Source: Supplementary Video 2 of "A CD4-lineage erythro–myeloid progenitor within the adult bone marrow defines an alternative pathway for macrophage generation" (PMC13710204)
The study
The authors ask where macrophages in adult mouse tissues and tumours come from, using DPE-GFP mice, in which regulatory elements of the Cd4 locus drive GFP. In this strain GFP marks T cells, plasmacytoid dendritic cells and a subset of tissue macrophages; the Rag1−/− background used here removes T cells.

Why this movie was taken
It is part of the basic description of GFP+ cells in tumours. E0771 mouse breast cancer cells were implanted in the inguinal mammary fat pad of DPE-GFP:Rag1−/− mice, and the surgically exposed tumour was filmed in the anaesthetised mouse by multiphoton microscopy. Green is GFP. Blue is probably blood vessels (intravenous Evans Blue–albumin) and white probably second harmonic generation (typically fibrillar collagen); the frames carry no colour key. Red is not explained in the text; it may be labelled tumour cells. The large panel is the XY view; the strips above and at left are side views through the z stack. Scale bars 70 µm (x) and 20 µm (z). The clock runs from 0 to 52 min 30 s over 91 frames, about 35 s apart.

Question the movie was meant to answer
Where are the GFP+ cells in the tumour relative to its vessels, and how do they behave over time?

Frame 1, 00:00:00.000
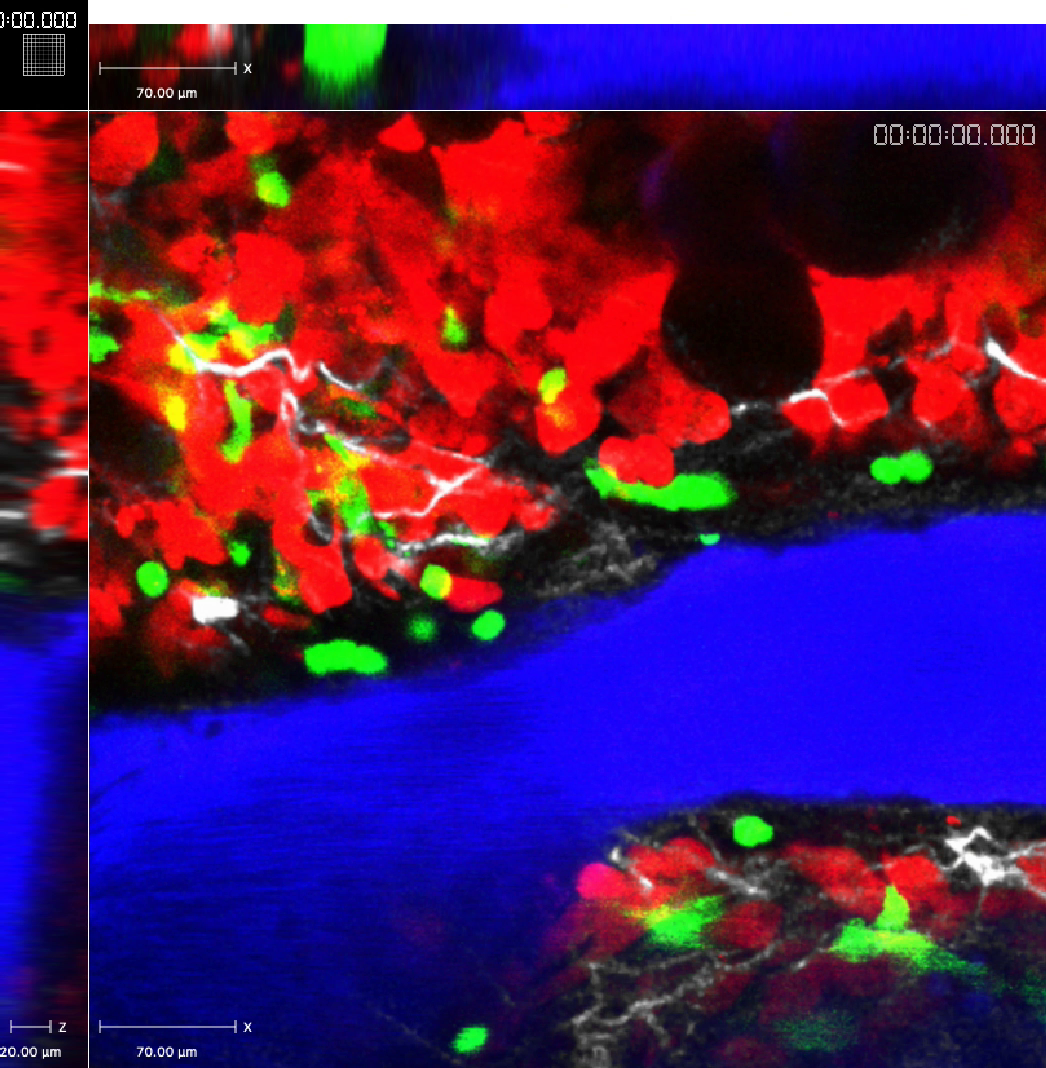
The tumour here is growing through mammary fat beside a large blood vessel, and immune cells occupy the tissue between them. Densely packed cells, probably the labelled E0771 cancer cells, press around large, round, unlabelled spaces about 80 µm across that are most likely surviving adipocytes. Fibres giving second harmonic signal, probably collagen, thread between the tumour cells and along the tumour margin. The vessel, over 100 µm wide, keeps its presumed Evans Blue–albumin tracer largely within a sharp boundary, so its wall shows no gross leak.

Without T cells in this Rag1−/− host, the GFP+ cells should be macrophages or plasmacytoid dendritic cells; GFP alone cannot separate them. They already take two broad forms. Compact, rounded cells about 15 µm across, and some elongated bodies that could be single cells or touching neighbours, lie in the tumour-cell-poor sleeve around the vessel. Irregular, extended cells sit among tumour cells and collagen, a shape more typical of tissue macrophages.

In other tumours, perivascular macrophages can stay resident while newly arrived monocytes and other leukocytes crawl through the matrix. The movie can test which GFP+ cells hold position and which move, but one frame cannot show whether the rounded cells recently left the blood.

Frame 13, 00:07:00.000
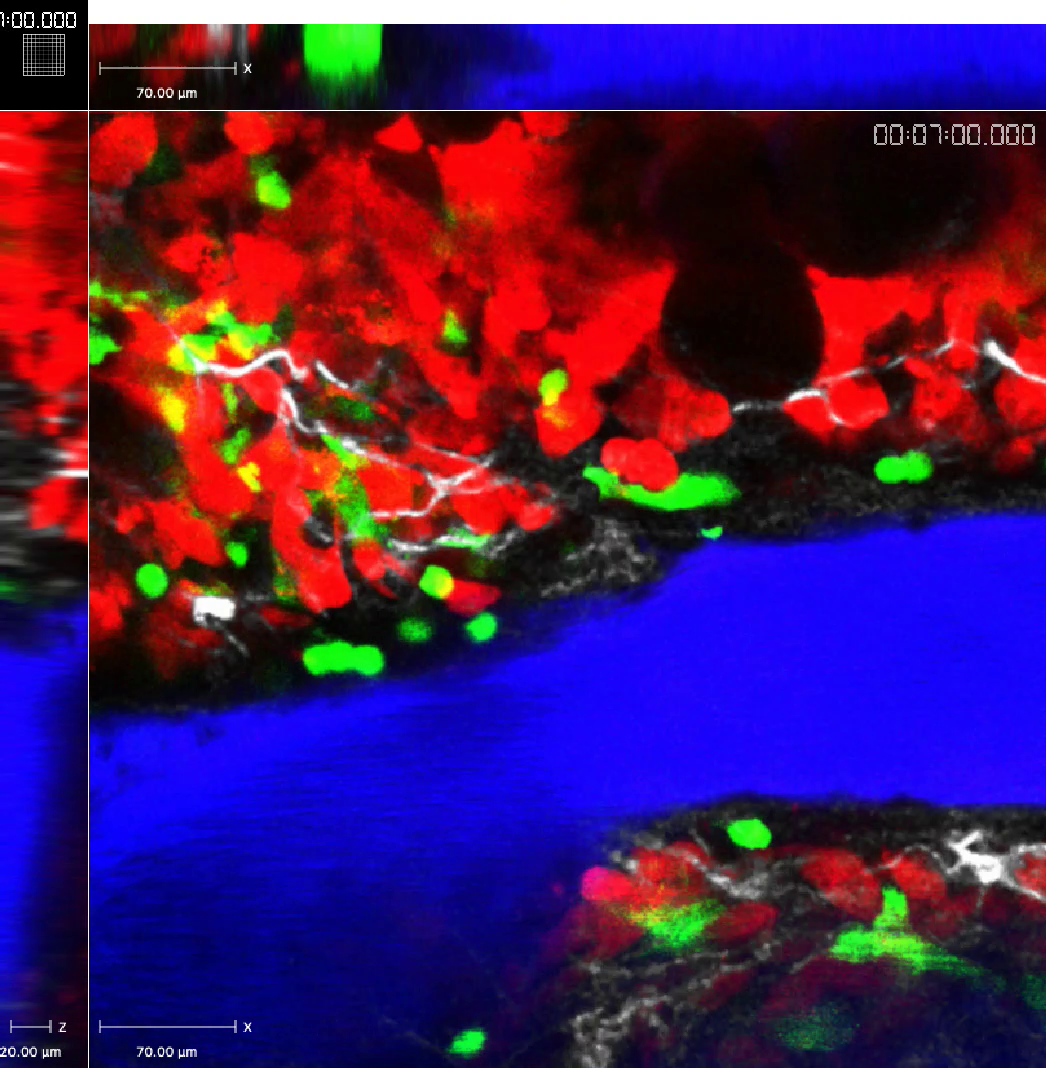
Over these seven minutes most GFP+ cells hold their place, and the clearest change is in one cell wedged between tumour cells beneath the collagen fibre. It starts as a continuous column just over 40 µm long, then thins in the middle by about 3.5 min, leaving a faint upper strand and a compact lower body. By 7 min a further GFP patch overlaps the tumour cell just below, toward the vessel. This suggests a macrophage or similar cell squeezing through a narrow gap, with actomyosin probably drawing its body after a leading protrusion. Part of the cell leaving the imaged depth, or a second cell entering it, would look similar, and the overlap alone does not show uptake of tumour material.

The rounded perivascular cells change outline and shift only a few micrometres, while the elongated bodies near the vessel stay put. No cell visibly crosses the vessel wall, so this interval fits local residence and probing better than brisk recruitment from blood.

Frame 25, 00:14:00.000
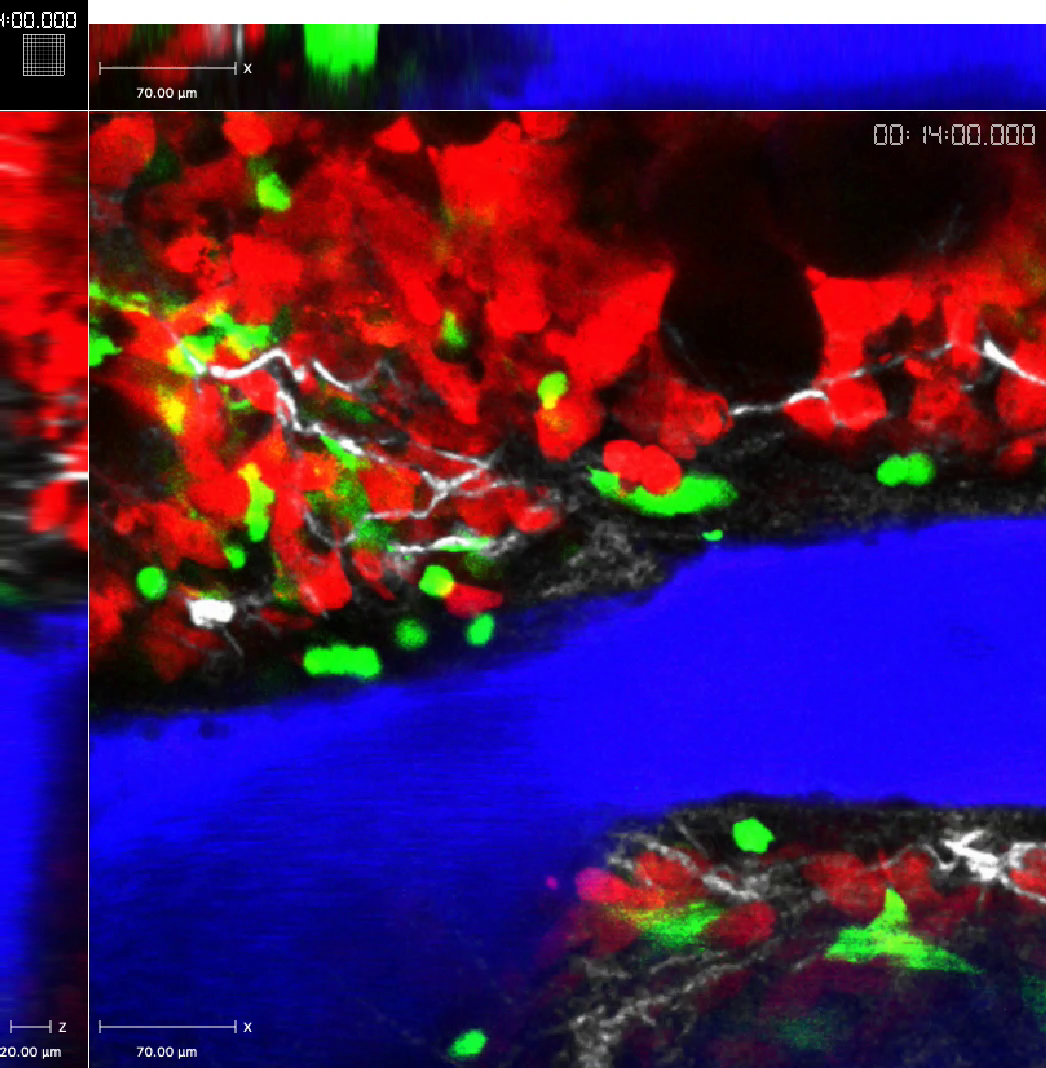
One GFP+ cell is now migrating between the tumour cells, which supports the earlier reading of a cell squeezing through a gap. Its new patch enlarges within about 2–3 min as most of the GFP above it fades, then lengthens toward the vessel into a body about 40 µm long by 14 min. The front advances about 25 µm, or roughly 4 µm/min, a pace seen in crawling leukocytes in other tissues. The cell probably extends along a gap and pulls its rear after it by actomyosin contraction. However, a small bent strand of GFP stays at the starting point beneath the fibre, so it has either left a tail behind or set out beside another cell, and a cell rising from another depth remains possible. Much of its overlap with tumour signal is lost as it moves, which fits cells lying over one another better than uptake of tumour material.

It travels toward the perivascular sleeve but has not reached it. The rounded perivascular cells and the extended cells barely shift, so migration is confined to a minority, and no GFP+ cell visibly leaves the vessel.

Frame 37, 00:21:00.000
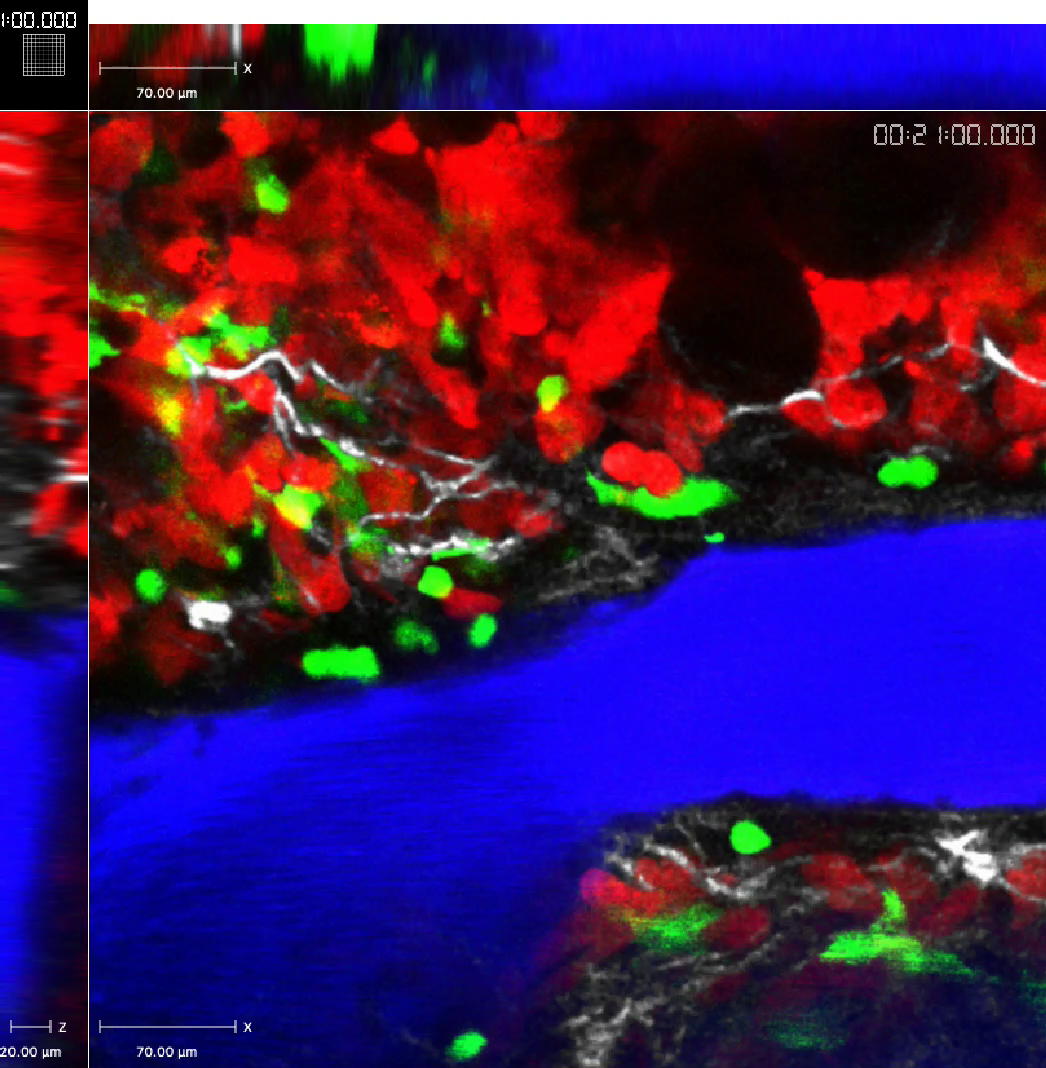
The migrating GFP+ cell changes course: it forks, commits to a new branch and turns sideways between the tumour cells, so its earlier heading toward the perivascular sleeve was not sustained. It is still a straight column at about 15 min. By 16.3 min an arm leaves its side, and by 17.5 min this arm swells over a neighbouring tumour cell while the vessel-directed limb shrinks. By 21 min the cell is a compact body about 20 µm to the side. GFP bridges the old and new positions throughout, which favours one cell over a second arriving from depth. Other leukocytes probe competing gaps this way, and actomyosin contraction probably withdrew the losing limb here. The renewed overlap with tumour signal again need not mean uptake.

Beside the vessel, one rounded GFP+ cell dims and becomes irregular, perhaps extending or shifting in depth. Most others, rounded or extended, stay put, and none visibly crosses the vessel wall.

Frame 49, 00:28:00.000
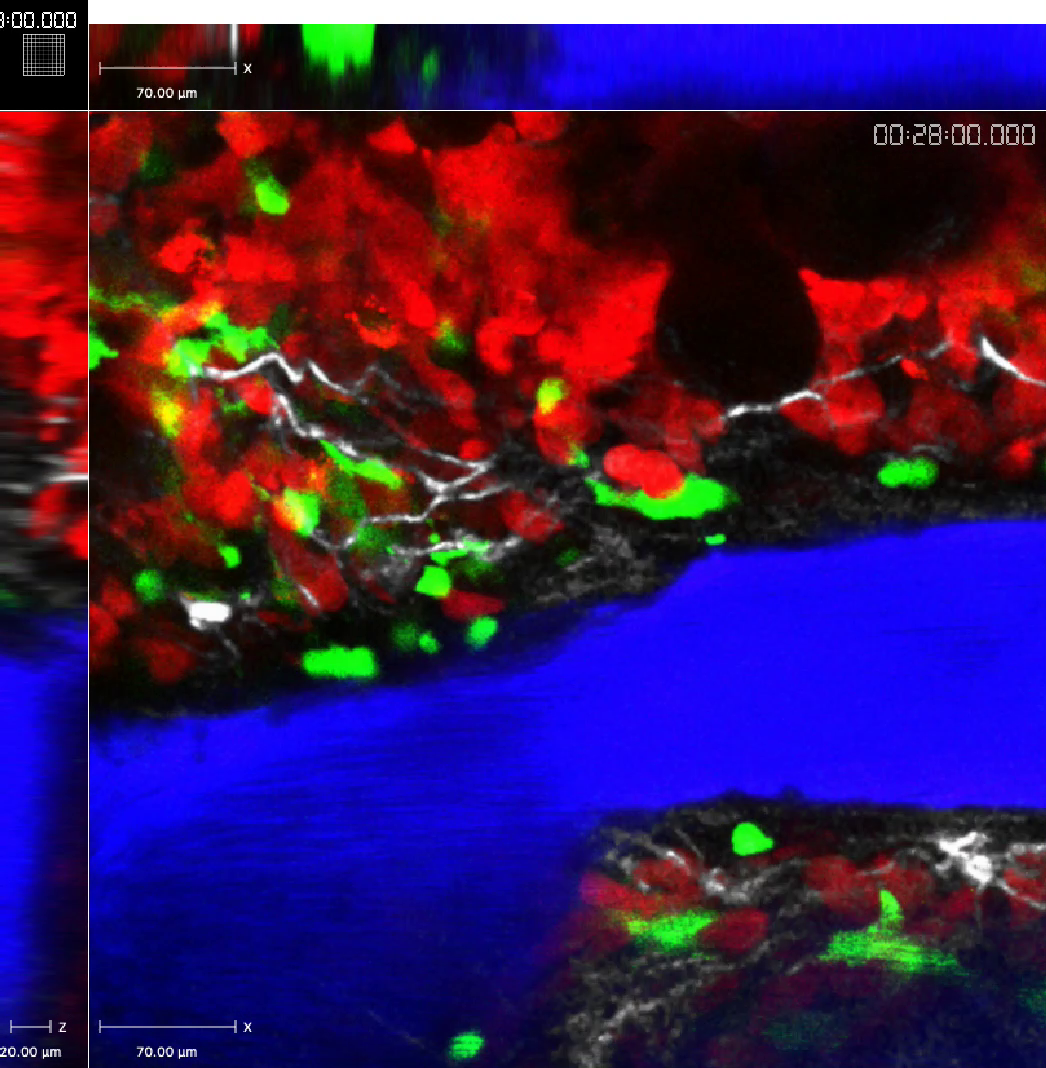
A second GFP+ cell is now extending, using a collagen fibre as its track, while the earlier migrant pauses. The GFP streak beneath the fibre brightens and lengthens from about 22–23 min; by 28 min its front has advanced nearly 20 µm, at about 4 µm/min, and its body has thickened, while its rear stays near the same point. This looks like contact guidance, familiar from leukocytes in other collagen-rich tissues: adhesion and actin-driven protrusion probably follow the fibre. Part of the brightening could be the cell rising into the imaged depth.

Near the large GFP+ cell that cups tumour cells beside the vessel, a GFP patch brightens on the edge of another tumour cell and by 28 min lies about 5 µm from the cupping cell's tip. It may be that cell's process, or part of another cell. The earlier migrant stays compact; tumour signal is fading across the field, probably by bleaching, so its slight loss of overlap says little about uptake. The dim, irregular cell by the vessel now shows a distinct bright lobe, which may be a protrusion or a second cell.

Inside the vessel, a tracer-excluding mound about 45 µm long, with rounded parts about 10 µm across, appears along the wall by about 24 min. It is probably a cluster of GFP-negative leukocytes, though wall folding into view would look similar. No GFP+ cell visibly crosses the wall.

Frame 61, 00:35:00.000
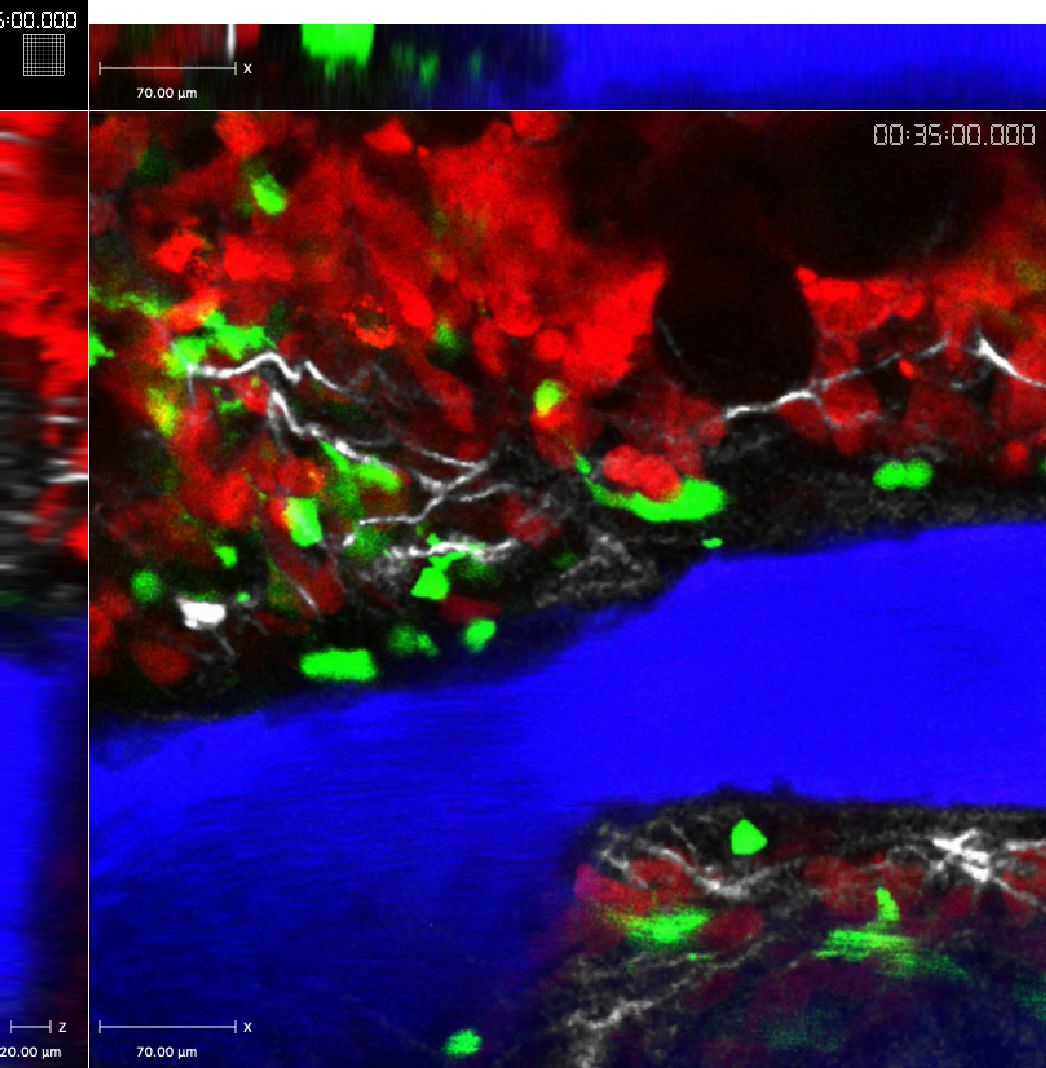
The GFP+ cells have settled into a phase of probing rather than travel, and two new links form beside the vessel. From about 29–31 min a short neck joins a compact perivascular cell to GFP that already lay along the collagen fibre 10–15 µm above. The neck persists to 35 min while the body stays put. The fibre-associated GFP bulges toward the body as they meet, so this could be one cell's actin-driven process on the matrix coming into view, or two cells making contact.

The large cell cupping tumour cells also becomes joined, by about 32 min, to the GFP patch on the neighbouring tumour cell. It now appears to hold a thin, beaded process against a second tumour cell, as a scanning macrophage might, though a touching neighbour cannot be excluded.

The fibre-guided cell has thickened toward its front without advancing, so its progress has stalled. The earlier migrant creeps about 4 µm toward the vessel and loses tumour-signal overlap faster than the neighbouring tumour cells fade. The bright lobe beside the dim perivascular cell persists, so it is not a brief protrusion. Farther along the vessel, an elongated body keeps the two rounded lobes it has had from the start, perhaps two touching cells, with no sign of division. No cell visibly crosses the vessel wall.

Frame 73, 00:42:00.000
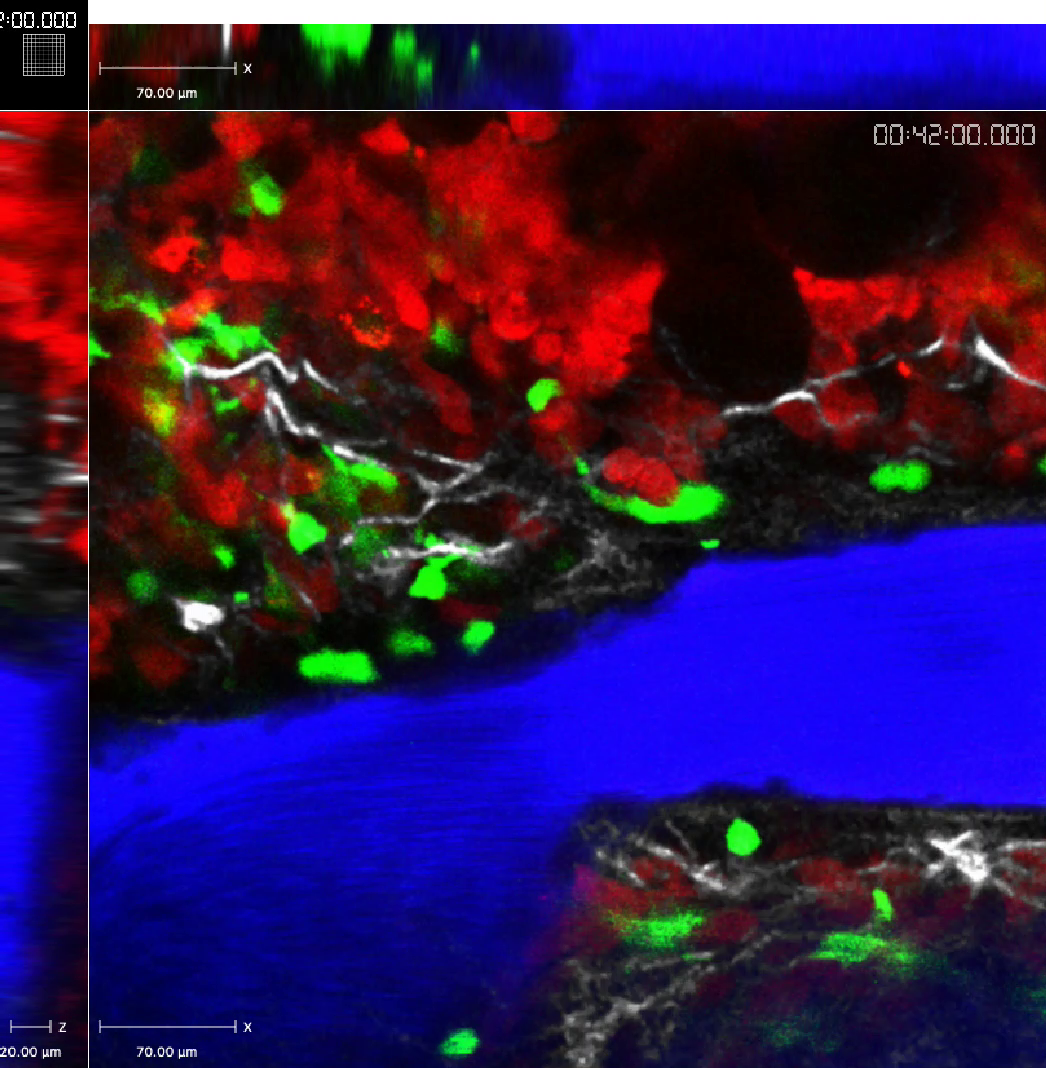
The GFP+ cells mostly stay where they are and change shape, and the earlier migrant now contracts without setting off again. It begins as a blocky body against a tumour cell. By about 38.5 min it has narrowed on that side, and it then rounds up roughly 4–5 µm nearer the vessel, leaving a thin process over the tumour signal. Actomyosin contraction probably gathered the body while this process stayed attached, either as a trailing tail or as a probing arm.

Deeper in the tumour, toward the adipocyte-like space, another GFP+ cell bends into a crescent and loses most of its tumour-signal overlap by 42 min. Both cases favour transient contact or overlap in depth over lasting uptake, although the continuing fade of tumour signal adds to the loss.

The collagen-linked perivascular cell keeps its neck, so this contact has lasted over 10 min. The cupping cell keeps its thin process on the neighbouring tumour cell, and the fibre-guided cell remains stalled. The dim perivascular cell keeps its bright lobe, which the side view places roughly 10 µm away in depth, so it could be a separate cell partly overlying it. The two-lobed body is unchanged. The vessel's lumen has narrowed by a few micrometres since 28 min, carrying the cells along its wall with it. No cell visibly crosses the vessel wall.

